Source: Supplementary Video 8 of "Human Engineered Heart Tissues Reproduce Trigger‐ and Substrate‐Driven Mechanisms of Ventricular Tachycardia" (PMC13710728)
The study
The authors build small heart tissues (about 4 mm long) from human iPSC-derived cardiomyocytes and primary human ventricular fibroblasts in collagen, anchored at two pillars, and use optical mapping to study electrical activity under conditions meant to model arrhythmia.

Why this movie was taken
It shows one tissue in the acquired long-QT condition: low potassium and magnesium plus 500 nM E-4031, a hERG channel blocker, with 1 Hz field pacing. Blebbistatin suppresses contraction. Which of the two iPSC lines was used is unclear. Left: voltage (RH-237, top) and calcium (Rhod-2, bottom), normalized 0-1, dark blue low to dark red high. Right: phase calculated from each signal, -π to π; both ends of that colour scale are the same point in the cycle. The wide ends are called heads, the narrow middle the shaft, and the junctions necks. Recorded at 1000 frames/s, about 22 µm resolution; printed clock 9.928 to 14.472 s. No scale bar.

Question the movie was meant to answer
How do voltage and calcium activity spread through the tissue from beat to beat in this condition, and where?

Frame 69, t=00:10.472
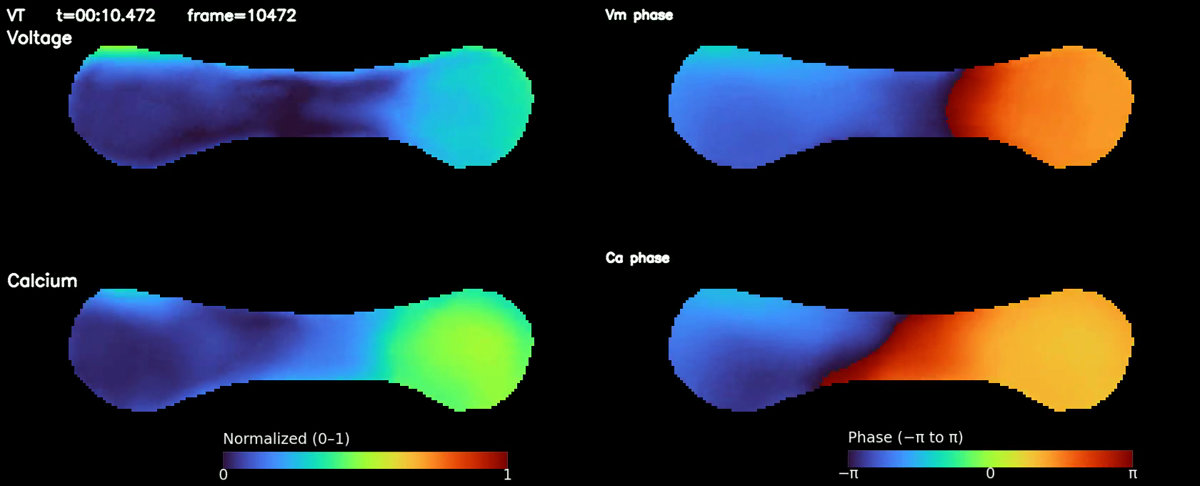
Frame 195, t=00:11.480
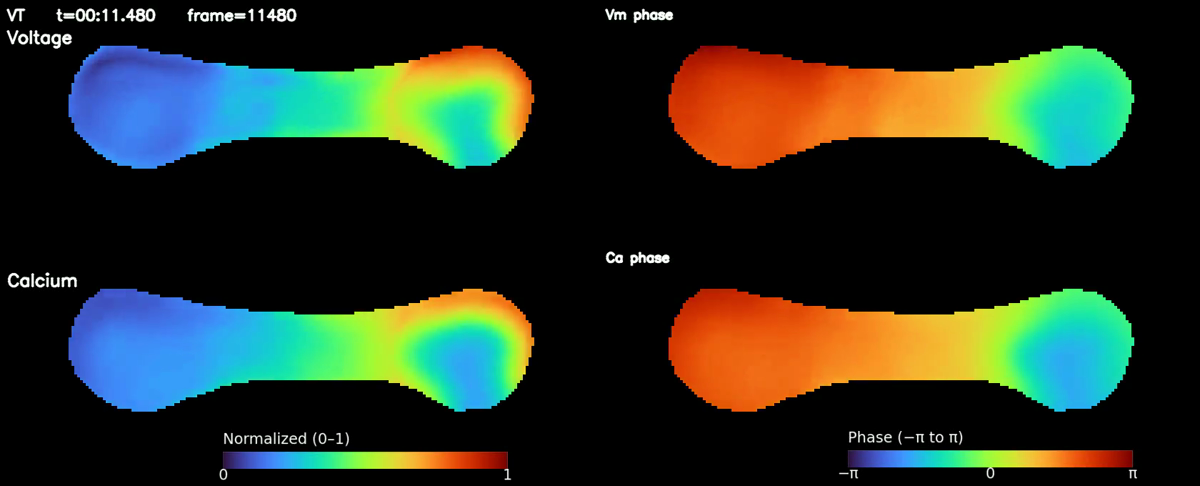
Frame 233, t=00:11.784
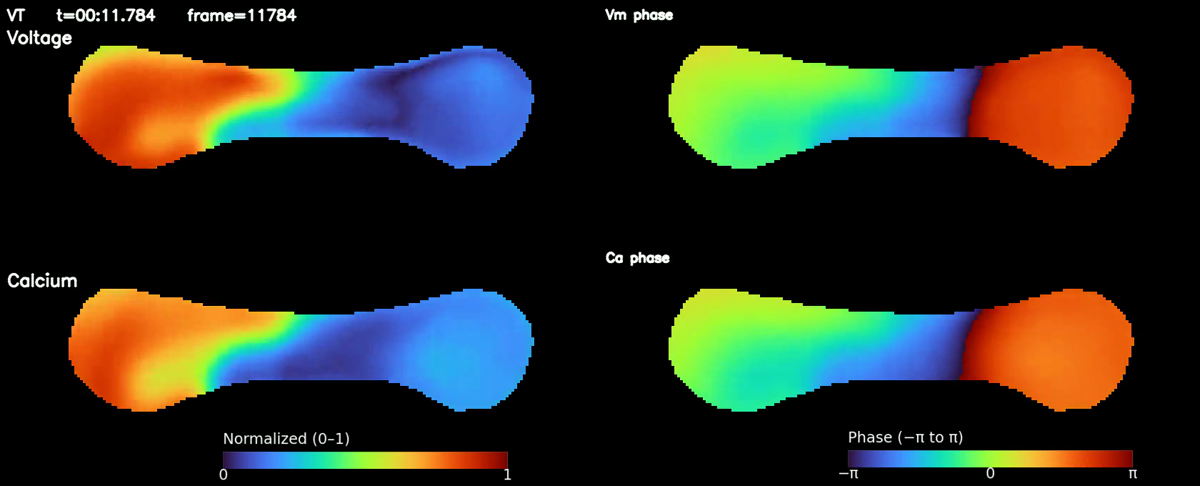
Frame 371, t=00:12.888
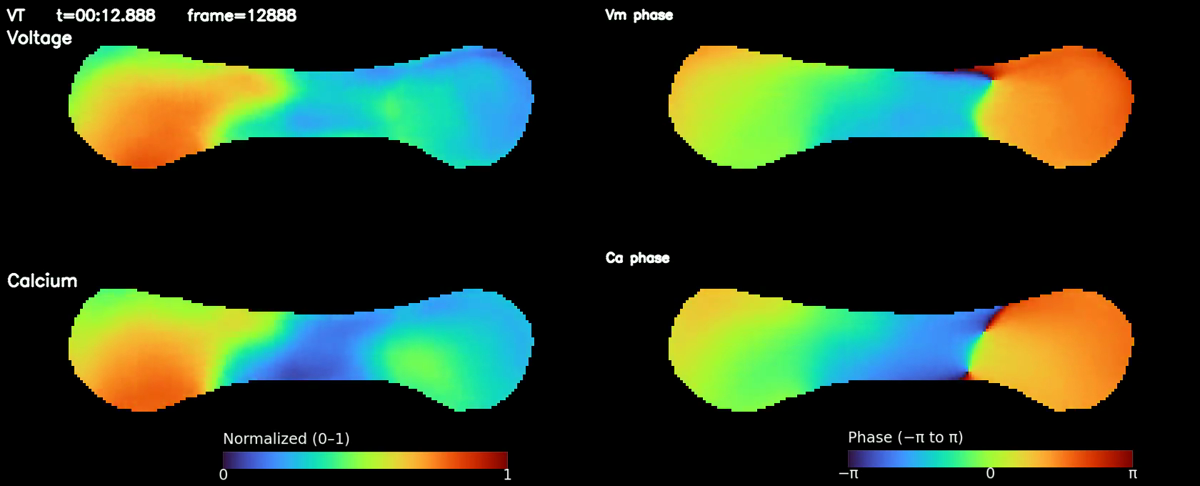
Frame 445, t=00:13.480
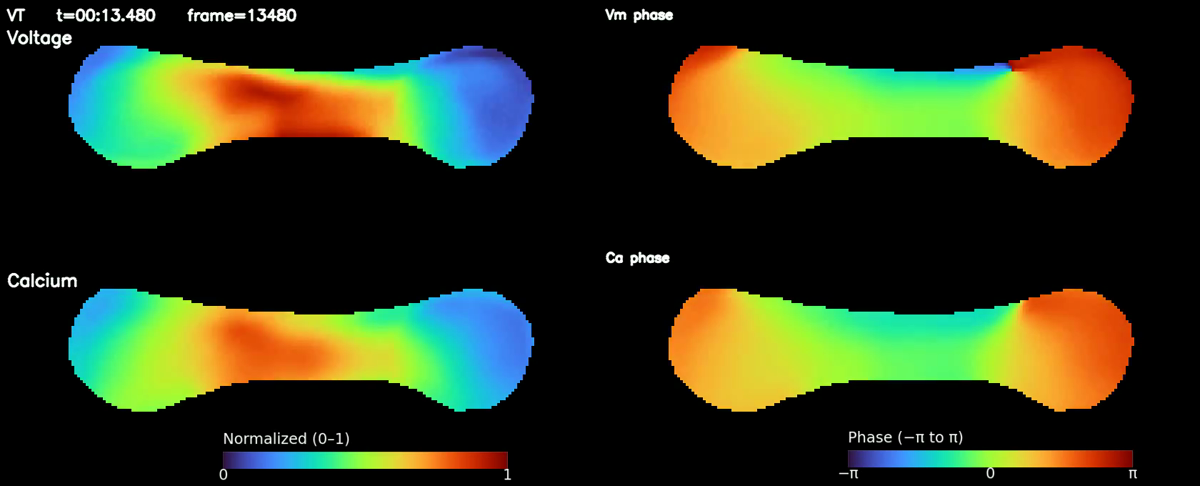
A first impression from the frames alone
The two heads slip by a whole beat into mirror-image synchrony as head-to-head delay grows and the source interval shortens. Frames: in the sheets and kymograph, the second head peaks at about frames 44, 124, 201, 275, 348 and 416, while the source margin rises at about 72, 146, 218, 285 and 350. The delay therefore grows from about 52 to about 66 movie frames (about 420 to 530 ms). At frame 293 the heads are at clearly different points in the cycle. By frames 406-439 their outer ends and then their cores fire together, with the second head one beat behind. Paired rotation becomes visible only when the lag reaches about one cycle. Knowledge: conduction delay that lengthens from beat to beat resembles Wenckebach behaviour, normally ended by a dropped beat. Inference: here the growing delay may end in phase matching instead, so that waves from both heads meet in the shaft and its late side can feed both. The tissue would then act as two coupled oscillators rather than one source plus a passive follower.

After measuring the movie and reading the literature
Two tissue ends briefly fire as mirror images
In one small human heart tissue made arrhythmia-prone with drugs, the far end fell further behind the near end over seven beats until it fired almost together with the near end's next beat, and in the last two of those waves fronts from both ends met in the narrow middle.

Two tests come first. Tracing activation backwards did not show both heads being fed from the shaft in either of two mergers, so I withdraw a shared-shaft double loop as my main reading. The tracer itself recovered only 0 of 5 early beats in voltage and 3 of 5 in calcium, so its failures are weak evidence. Stimulus timing cannot be tested, because the movie carries no stimulus marks.

What is seen: a focus in the upper left head beats faster than the 1 Hz pacing. Over seven beats its interval shortens from about 580 to 390 ms, while the lag to the right outer end lengthens from 267 to 467 ms, or 0.47 to 1.20 cycles; calcium agrees. Mirror correlation of the heads rises to 0.74 and then falls. The outer ends fire 9 ms apart on one beat, and about 85 and 112 ms apart on the beats either side.

The first reader's account needs correcting. Most added delay lies inside the heads (+151 ms from source to mid-shaft, +197 ms within the right head) and little from mid-shaft to right outer end (about +50-60 ms). Cores reach at most about 0.85 cycle, and in the frames named the right core leads by about 120 ms. No beat is lost: the right head follows the shaft on 8 of 8 beats. Not every measure agrees: lags from steepest upstroke at the outer ends dip late, where upstrokes are double.

The front enters the right head along its upper margin, rounds the end and returns through the lower neck. The return becomes a separate wave by about 12.15 s. It meets the incoming front near the right neck, then in mid-shaft on 2 of 8 shaft beats. The simplest account is rate-dependent slowing and partial block at the junctions, with synchrony as a passing match between total delay and a shrinking interval. The junction as cause, and the origin of the 13.6 s left-corner beat, are untested.

Coupled oscillators are unlikely: the right head shows no rhythm of its own. One cycle of lag was not enough to bring mirror rotation in Video 6 (0 of 1): lag reached 1.12 cycles and the next beat blocked. The control fires within about one frame.

The paper already describes growing activation time, junction block and paired counter-rotating rotors converging centrally in this recording. Its main figures could not be opened; Supplementary Figs S7 and S8 were. What remains new is the per-beat relative phase and where the delay builds up, in one tissue.

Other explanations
A. Shared-shaft double loop feeding both heads: about 0.2. For: images at 13500-13580 ms show the top shaft margin and then both top corners. Against: 0 of 2 mergers traced to both heads; 150-ms gap at the left corner.

B. Two coupled oscillators (the reader's inference): about 0.08. For: returning right-head waves do enter the shaft. Against: right head follows the shaft 8 of 8 times at 183-243 ms, no independent rhythm; outer ends within 20 ms on one beat only.

C. One cycle of lag triggers paired rotation: about 0.07. Against: Video 6 at 1.12 cycles, 0 of 1, ended in block; right-head return begins at about 0.69 cycle here. n is too small to exclude it.

D. 1 Hz field stimulus near 13.5 s exciting the left corner or both ends: about 0.15 for the left corner beat. For: control upstrokes fall near N.52 s; a tissue-wide deflection at 10.50-10.56 s. Against: none stands out at 11.5, 12.5 or 13.5 s; the right front arrives from the neck. Stimulus marks are not in the movie, so this cannot be tested.

E. Display or phase artefact: below 0.05; voltage and calcium agree and phase panels were not used for timing.

These overlap: D may supply the left beat within the kept explanation.

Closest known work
Nearest: PMC13710728 (the source, most sections opened). Same recording, growing activation time, block at necks, paired counter-rotating rotors converging. Left as new: relative phase per beat and the split of delay into left head, shaft and right head.

PMC4533242 (opened, passages): double-loop reentry with a central isthmus and block at thin-to-thick transitions in canine infarct. Same narrow-to-wide logic; differs in infarct substrate, stable tachycardia and premature stimulation. The shared-isthmus part was not supported here.

PMC10411729 (opened, passages): simultaneous loops and focal sources in canine torsades; whole heart, no two-ended phase measure.

PMC4935945 and PMC6004038 (search listings only, not opened): modelled dynamical Wenckebach block; slow-conduction reentry in HL1-6 cells.

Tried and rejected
- Back-tracing of activation: simple version stuck at local minima and failed its own positive control; tolerant version failed it in 0 of 5 voltage and passed 3 of 5 calcium early beats. Its positive traces were used; its failures count weakly. Result went against the shared-shaft reading, whose probability was lowered.
- Stimulus timing from tissue-wide deflections: one event only, untestable.
- Core lags from dV/dt maxima: false early detections, replaced by 50% upstroke.
- One-cycle lag as sufficient trigger: 0 of 1.
- Skipped right-head beat: none in 8.
- Main figures and preprint not available.

